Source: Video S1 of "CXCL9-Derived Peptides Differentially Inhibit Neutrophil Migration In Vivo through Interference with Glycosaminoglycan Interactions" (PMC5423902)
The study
The authors make synthetic peptides from the COOH-terminal tail of the chemokine CXCL9, which bind glycosaminoglycans (sugar chains that hold chemokines on vessel walls), and test what they do to chemokine binding and to neutrophil behaviour in mice.

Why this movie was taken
To watch neutrophils and vessel wall in the exposed cremaster muscle of living, anaesthetised male C57Bl/6J mice by spinning disk confocal intravital microscopy (20x water objective). Mice got saline (control, video I) or the peptide CXCL9(74-103) (video II) intravenously, 5 min before an intrascrotal injection of 1 µg human CXCL8 (called IL-8 on the title card). Endothelium is labelled with anti-CD31-Alexa 647 (apparently blue), neutrophils with anti-Ly6G-PE (apparently red). Filmed 60 min after CXCL8; the paper's recordings last 5 min per field, but no clock is seen and playback speed is not given. The file opens with a title card; the two conditions probably follow one another, but this is unsure, so use the cards. The paper counts a neutrophil as adherent if stationary for at least 30 s. Scale bar 60 µm.

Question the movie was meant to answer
How do neutrophils behave at the venule wall after CXCL8, and does this differ between saline and peptide?

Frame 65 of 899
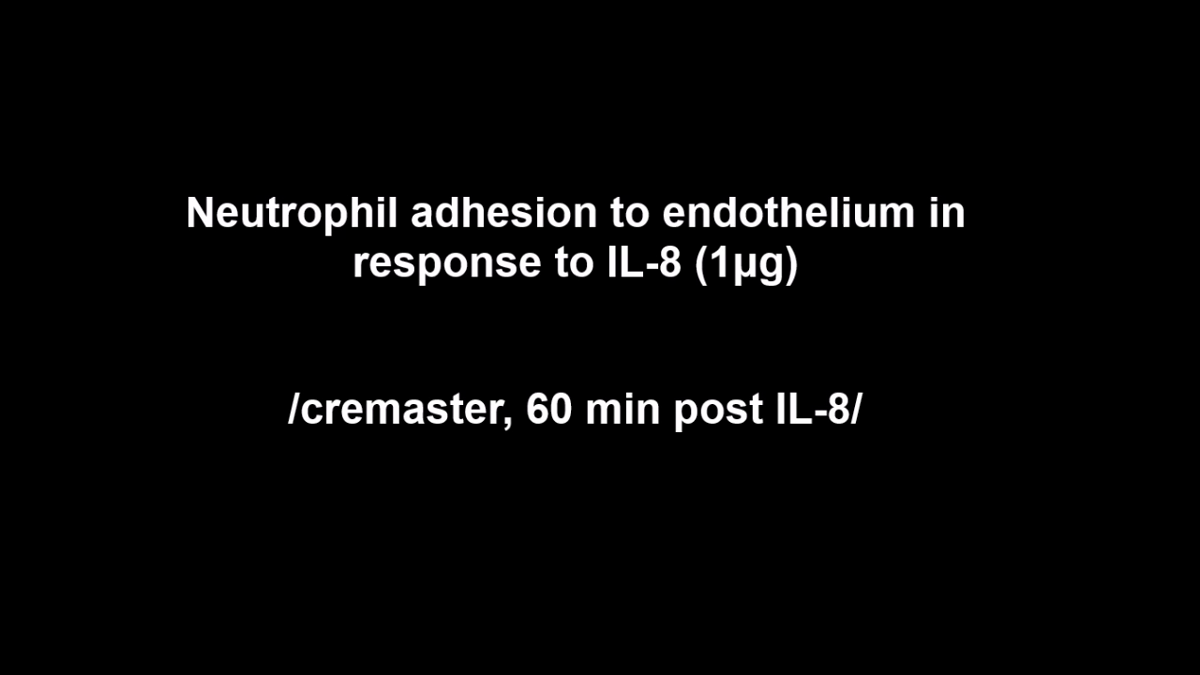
The system is a venule in mouse cremaster muscle, where endothelial cells (CD31-labelled) line the vessel and neutrophils (Ly6G-labelled) pass in the blood. In inflamed venules generally, selectins let neutrophils tether and roll slowly against the flow, which brings them close enough to sense chemokine held on the endothelial surface by glycosaminoglycans such as heparan sulphate. Without that anchorage, flowing blood would carry the chemokine off. Mice have no CXCL8 of their own, but the human protein activates their neutrophils, mainly through CXCR2; signalling then switches β2 integrins to a high-affinity state that grips endothelial ICAM-1, so the cell arrests, crawls and may cross the wall.

CXCL9(74-103) carries the glycosaminoglycan-binding tail of CXCL9 but lacks the chemokine's folded core, so it should occupy the sugar chains without activating the cells. The experiment asks whether this leaves less CXCL8 displayed and so fewer arrested neutrophils than in saline-treated mice.

No tissue is visible yet: the title card only names neutrophil adhesion after 1 µg IL-8, 60 min on. By then CXCL8 has probably reached the venules from the tissue side and recruitment should be under way, but the state of the cells and vessel wall cannot yet be judged.

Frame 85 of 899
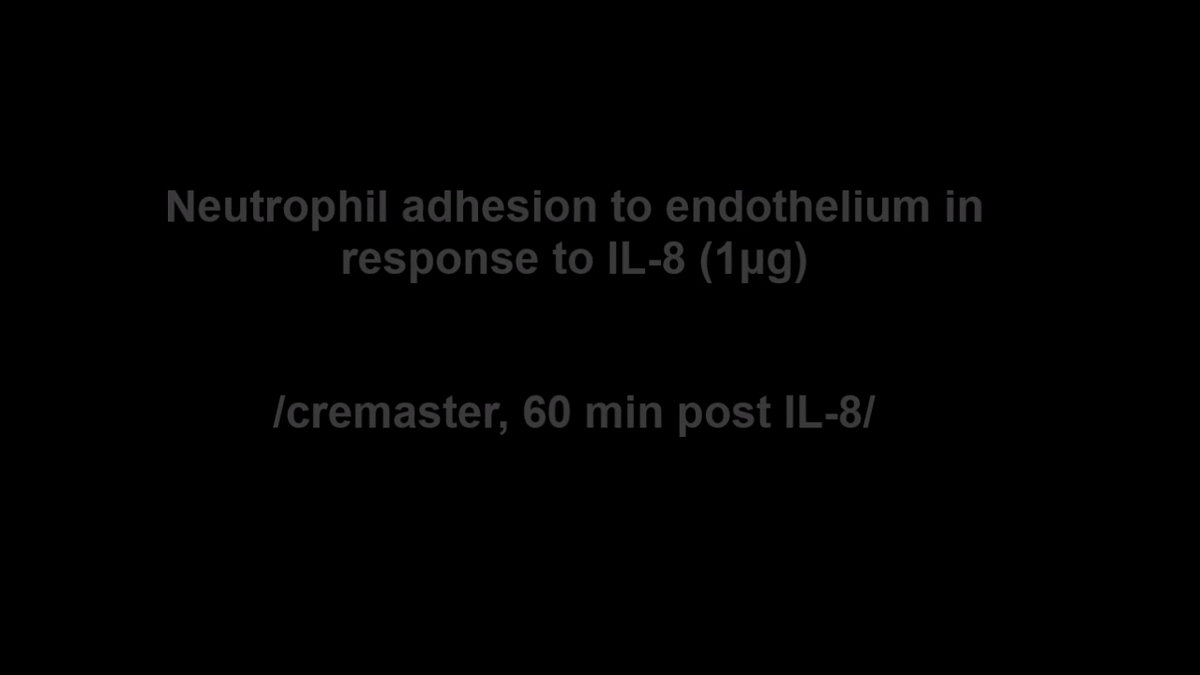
Neither the venule nor its neutrophils have come into view: the title card is only fading out, so this interval says nothing yet about adhesion, and the earlier account stands untested.

One point of timing will matter once the tissue appears. Arrest itself is fast: in other inflamed venules, rolling neutrophils can stop within seconds of sensing surface-held chemokine. A recording begun 60 min after CXCL8 will therefore probably open on a wall that already carries cells recruited earlier, alongside any new arrivals. The number of attached neutrophils at the start would then reflect the preceding hour of capture, crawling, detachment and exit into the tissue, while cells seen stopping or letting go would report how adhesive the endothelium is at that moment. The card does not say whether saline or peptide comes first.

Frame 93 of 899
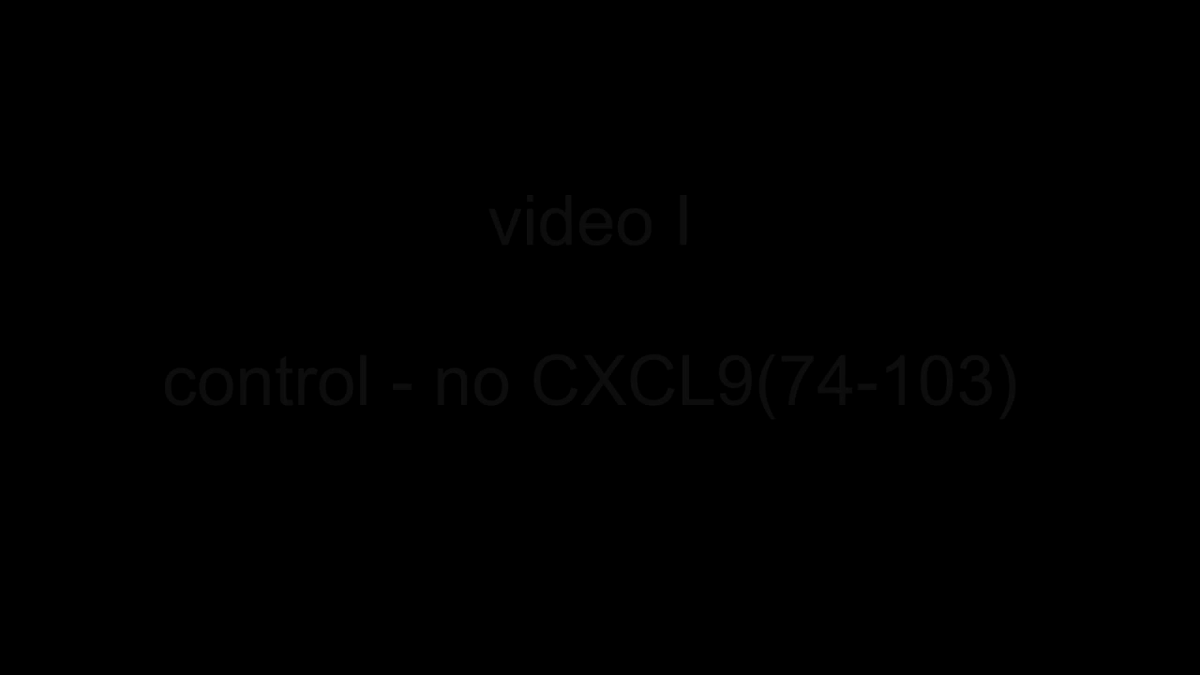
The next venule will belong to a saline-treated mouse: a new card names video I, "control - no CXCL9(74-103)", which settles the order left open earlier. No cells or vessel wall are visible yet, so nothing about adhesion has been shown.

In this animal no peptide competes for the endothelial glycosaminoglycans, so CXCL8 that reached the venule should be free to bind heparan sulphate and be displayed to passing neutrophils. If that display drives arrest, Ly6G-labelled cells should be held against the CD31-labelled wall, some of them staying put despite the flow. This is the reference for video II, but it is not an unstimulated baseline: the control mouse also received CXCL8, and surgical exposure of the cremaster by itself is known to induce P-selectin-dependent rolling. Rolling alone would therefore say little about CXCL8; firm arrest is the more telling response.

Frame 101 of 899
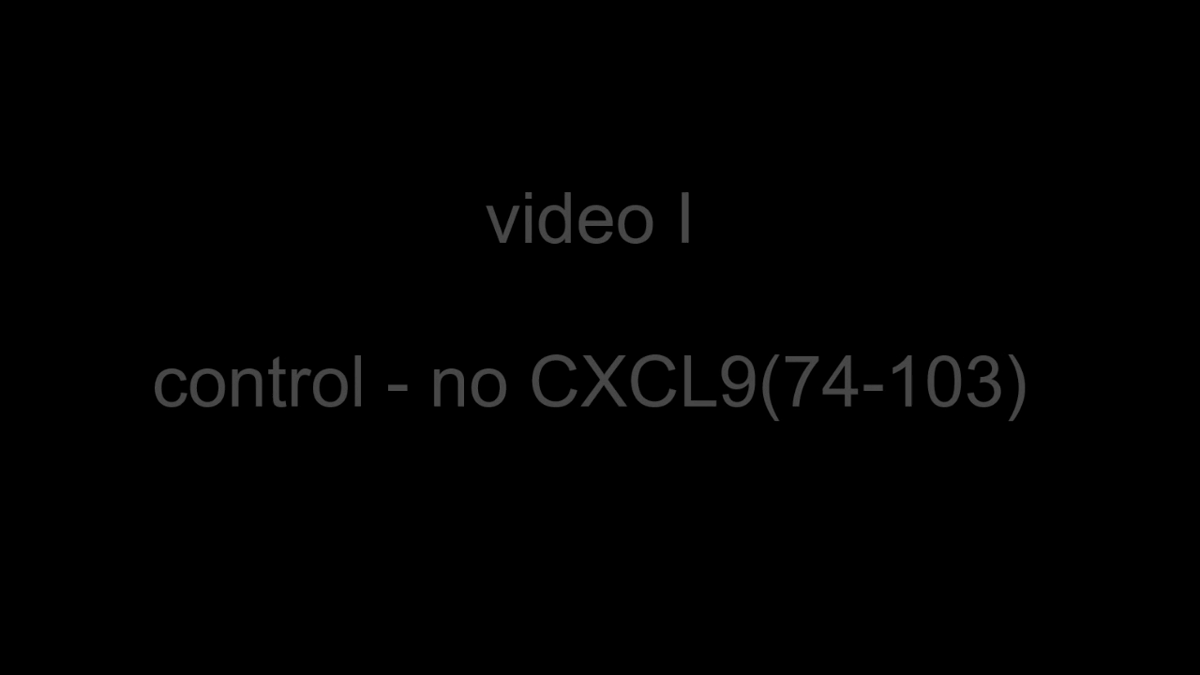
The control venule and its neutrophils are still out of view: only the card for the saline-treated mouse is coming up, so this interval adds no evidence about adhesion and changes nothing in the earlier account.

One point will help in reading the tissue when it appears. Anti-Ly6G marks the neutrophil and anti-CD31 marks the endothelium, but neither reports CXCL8, heparan sulphate or the state of the integrins. Chemokine display on the wall will therefore have to be inferred from what the neutrophils do. A cell that holds its place against the flow is probably gripping through activated β2 integrins, whereas one that slips steadily downstream is more likely held only by short-lived selectin bonds. Neutrophils carried freely in the bloodstream may move too fast to be resolved, so the labelled cells seen clearly will favour those already interacting with the wall.

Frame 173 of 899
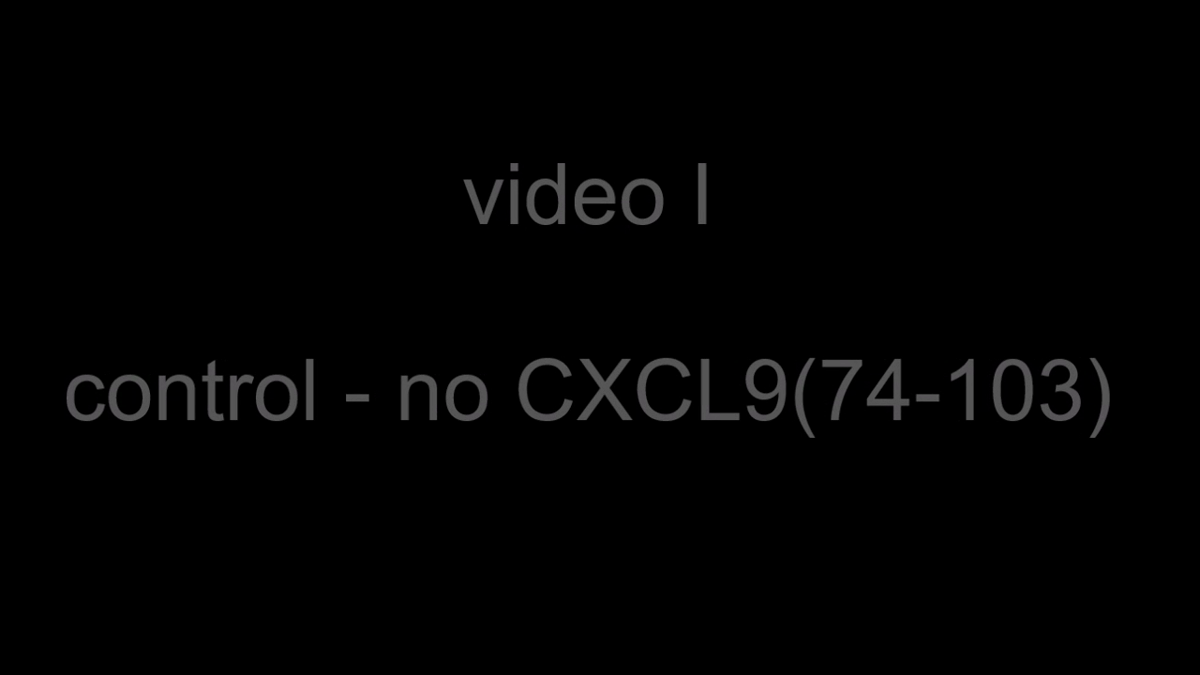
The control venule has still not appeared: the card naming the saline-treated mouse has come up and is now fading, so no neutrophil or endothelial cell has been seen and the earlier account remains untested.

When the tissue follows, where the cells stop will be as informative as how many do. In cremaster muscle generally, neutrophils attach mainly in postcapillary venules, whose endothelium carries P-selectin and ICAM-1 and where shear is lower than in arterioles; CD31 outlines endothelium in all vessel types, so the label alone will not identify a venule. CD31 is also concentrated at endothelial junctions, which should show whether attached neutrophils gather near cell borders, the usual sites of crossing. A Ly6G-labelled cell beyond the CD31 outline would probably have left the vessel already, and should not be counted as adherent to the wall.

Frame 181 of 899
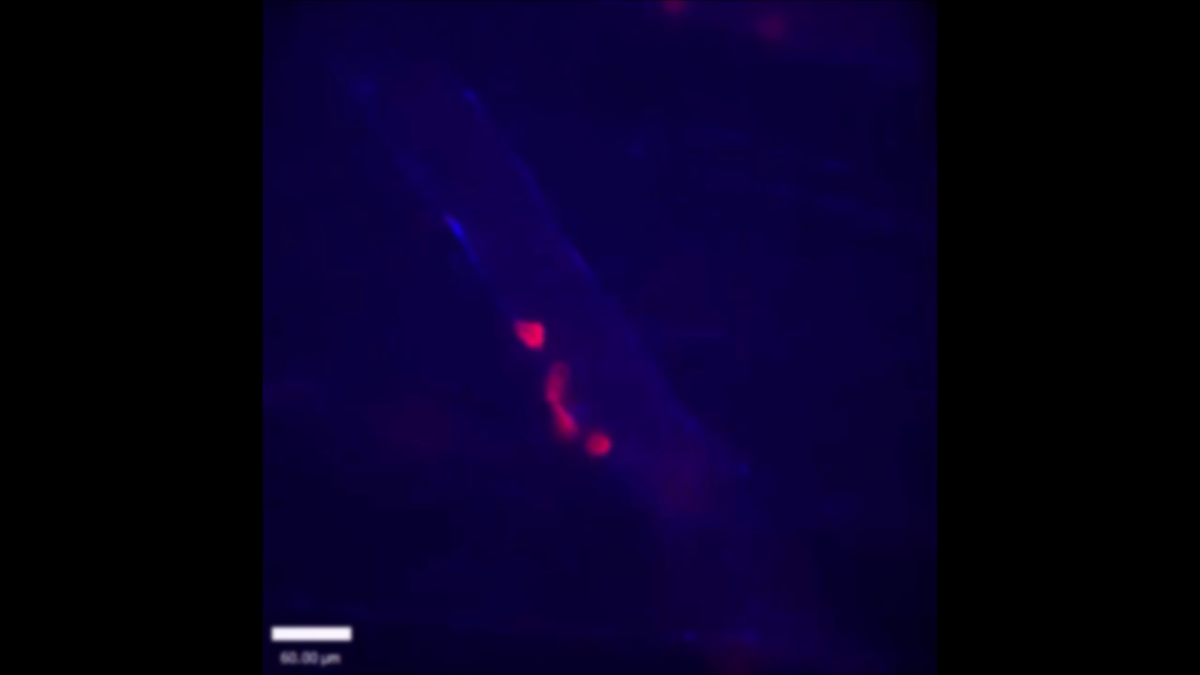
The control venule is now in view, and an hour after CXCL8 its wall already has neutrophils beside it. CD31-labelled endothelium outlines a wide vessel, roughly 60 µm across by the scale bar, and Ly6G-labelled cells form a short row along one side while the opposite wall in focus is bare. The longest labelled body, about 50 µm long, narrows in the middle and is too long for one neutrophil, so it is probably two cells end to end.

This uneven placement could reflect a patch of endothelium displaying more CXCL8 or adhesion molecules, or captured cells helping to slow others, as known in other venules. The row appears to lie on the luminal side, but a single optical view cannot exclude cells within or just outside the wall. Nor can one moment separate arrest from slow rolling: the cells must hold their places before integrin-mediated adhesion can be inferred. Fainter, blurred Ly6G signal elsewhere probably comes from neutrophils out of focus.

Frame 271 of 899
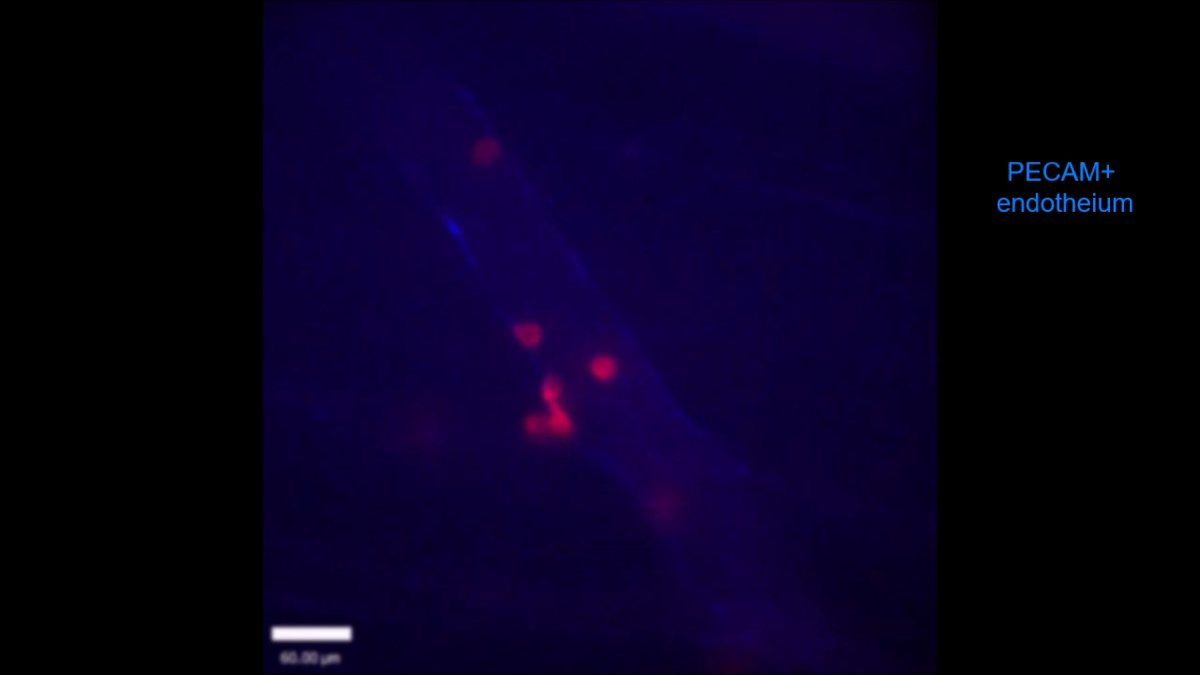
The control venule now shows both passage and arrest, and one neutrophil is seen stopping. The angular cell on the wall and the elongated pair beside it hold their places throughout, consistent with integrin-mediated arrest. Rounder neutrophils travel one after another along the vessel, from the pair toward the angular cell and beyond, advancing some 20–60 µm between successive images. The round cell at the end of the original row is one of these: it slides past the held cells and leaves, so not all of that row was adherent. Such short, uneven steps fit rolling. Without a clock, the 30 s criterion cannot be confirmed.

Late in the interval another neutrophil approaches from outside the CD31 outline. It appears first as a long, curved trace, as if moving fast through a narrow vessel out of focus, and then as a round body whose steps shorten from about 50 to 17, 15 and 8 µm. It comes into focus against the outer side of the pair and stays, as expected when chemokine activates its integrins. Because it moved inward, it is not a cell leaving the lumen; a small side vessel joining here is the likelier route, although its walls are not clear. That weakens my luminal reading: the cluster probably sits at or near a branch mouth.

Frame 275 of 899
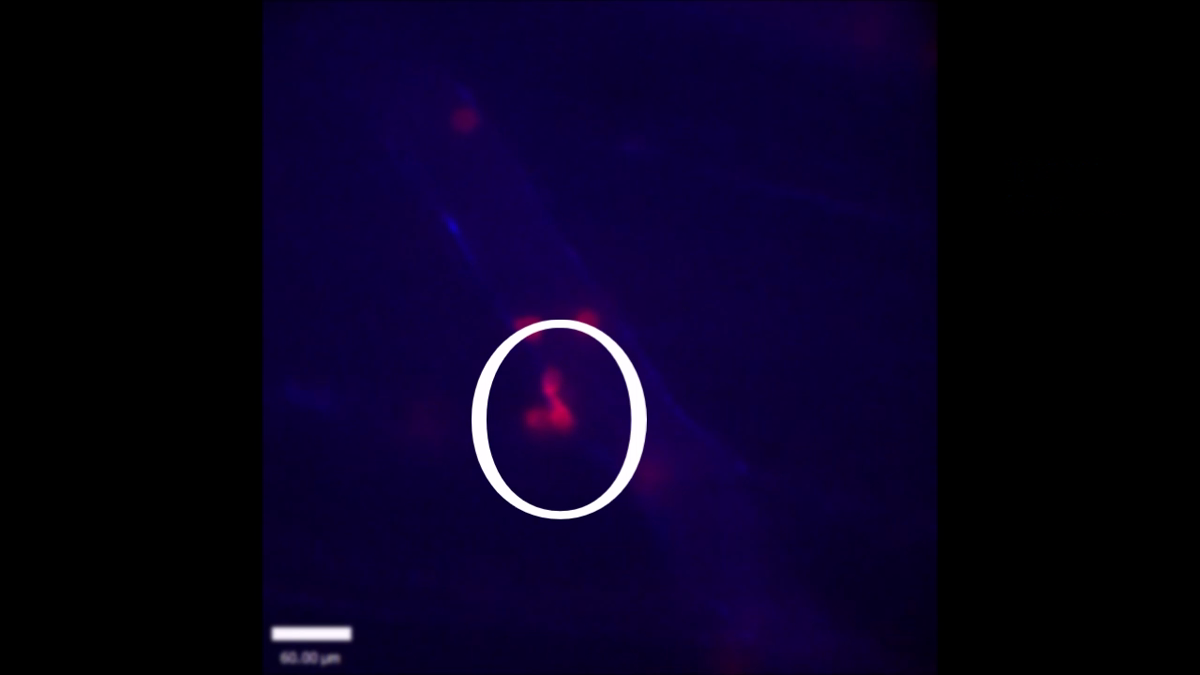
The saline-treated venule separates held neutrophils from travelling ones clearly. The pair with its newly stopped third companion and the angular cell downstream of it on the same wall keep their relative places, sharing only a slight tissue shift. Meanwhile, three rounder Ly6G-labelled cells advance together along the vessel, each about 25–40 µm, toward and past the brightly CD31-labelled stretch of wall. Their matching direction and similar steps indicate cells carried by one flow.

Such cells are most likely rolling: selectin bonds break and re-form, letting shear move the cell on, whereas the held cells are probably anchored by activated β2 integrins. Without elapsed time, though, rolling speed is unknown. The authors have ringed the cluster, presumably as an example of adhesion; it keeps its shape, so this interval gives no sign of exit through the wall.

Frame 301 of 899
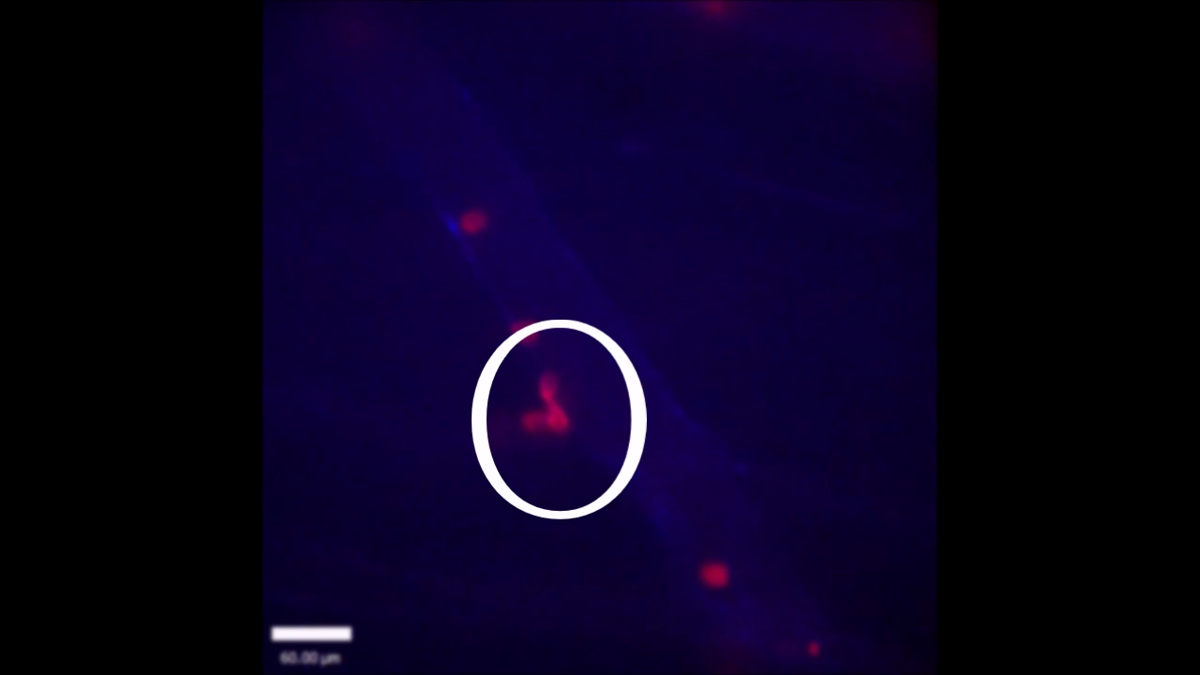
The control venule keeps delivering neutrophils along its wall, but none stops during this interval: the endothelium holds the cells it already has while other cells pass over it. Rounder Ly6G-labelled cells advance past the cluster to the bright CD31 stretch and beyond; behind them enter another neutrophil and a much smaller Ly6G-labelled body.

One passing neutrophil takes shorter steps beside the cluster and the angular cell, then moves on; it is probably the cell now near the bright CD31 stretch. It may have formed longer-lived selectin bonds or brushed the held cells, but it did not arrest here. Neighbouring cells exposed to the same flow thus behave differently, probably because only some have received enough chemokine signal to activate their β2 integrins.

Outside the CD31 outline, a blurred neutrophil that had stayed in one place since the control came into view begins to creep toward the cluster. It takes the path used by the earlier arrival, which supports a side vessel joining there. The cluster shows no clear spreading, detachment or crossing.

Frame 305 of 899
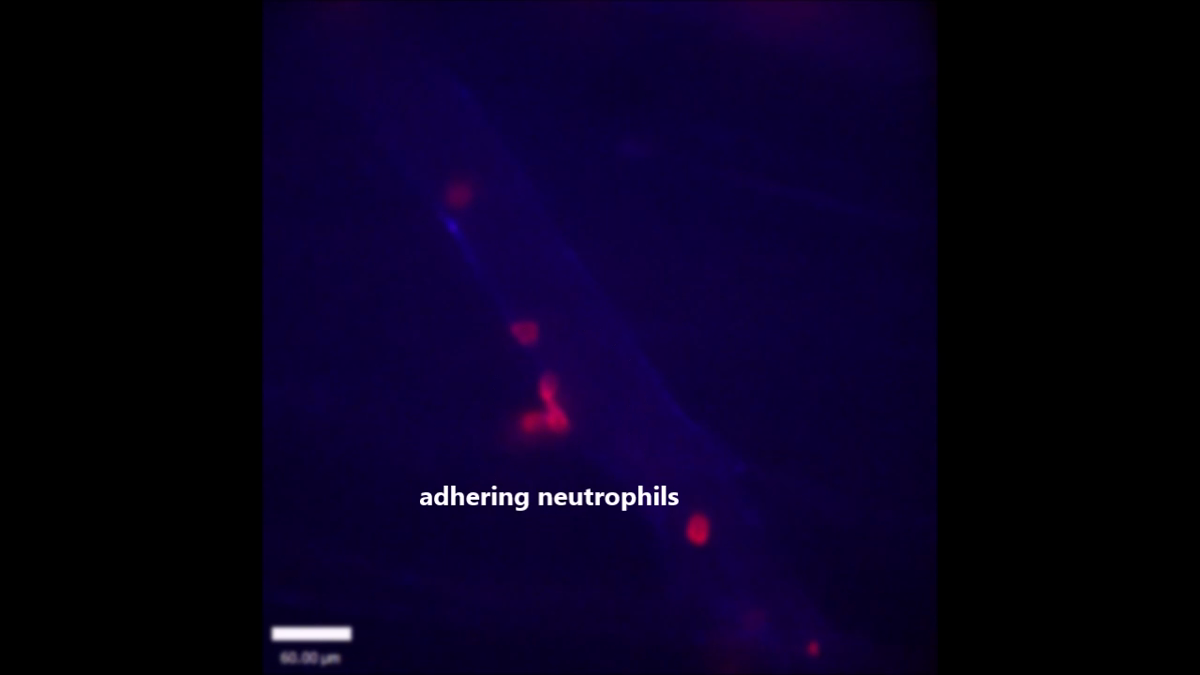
The control endothelium keeps its grip on the same neutrophils while blood flow carries others past. The three-cell cluster and the angular cell just downstream hold their places and shapes, and the authors' caption now calls the cells here "adhering neutrophils", supporting the integrin-mediated arrest inferred earlier. The label cannot supply the missing clock.

In a single step, the neutrophil upstream of the cluster advances about 35 µm and the one near the bright CD31 stretch about 25 µm, both in the established direction. A faint newcomer appears behind them, and the blurred neutrophil from outside the CD31 outline has reached the cluster's outer edge. The unequal steps fit rolling, in which each cell's speed depends on its own selectin bonds, but different distances from the wall could also explain them.

The upstream cell now looks slightly elongated along the vessel, possibly from shear pulling on its tethers, though rotation or motion during exposure could do the same. No new arrest or detachment is seen.

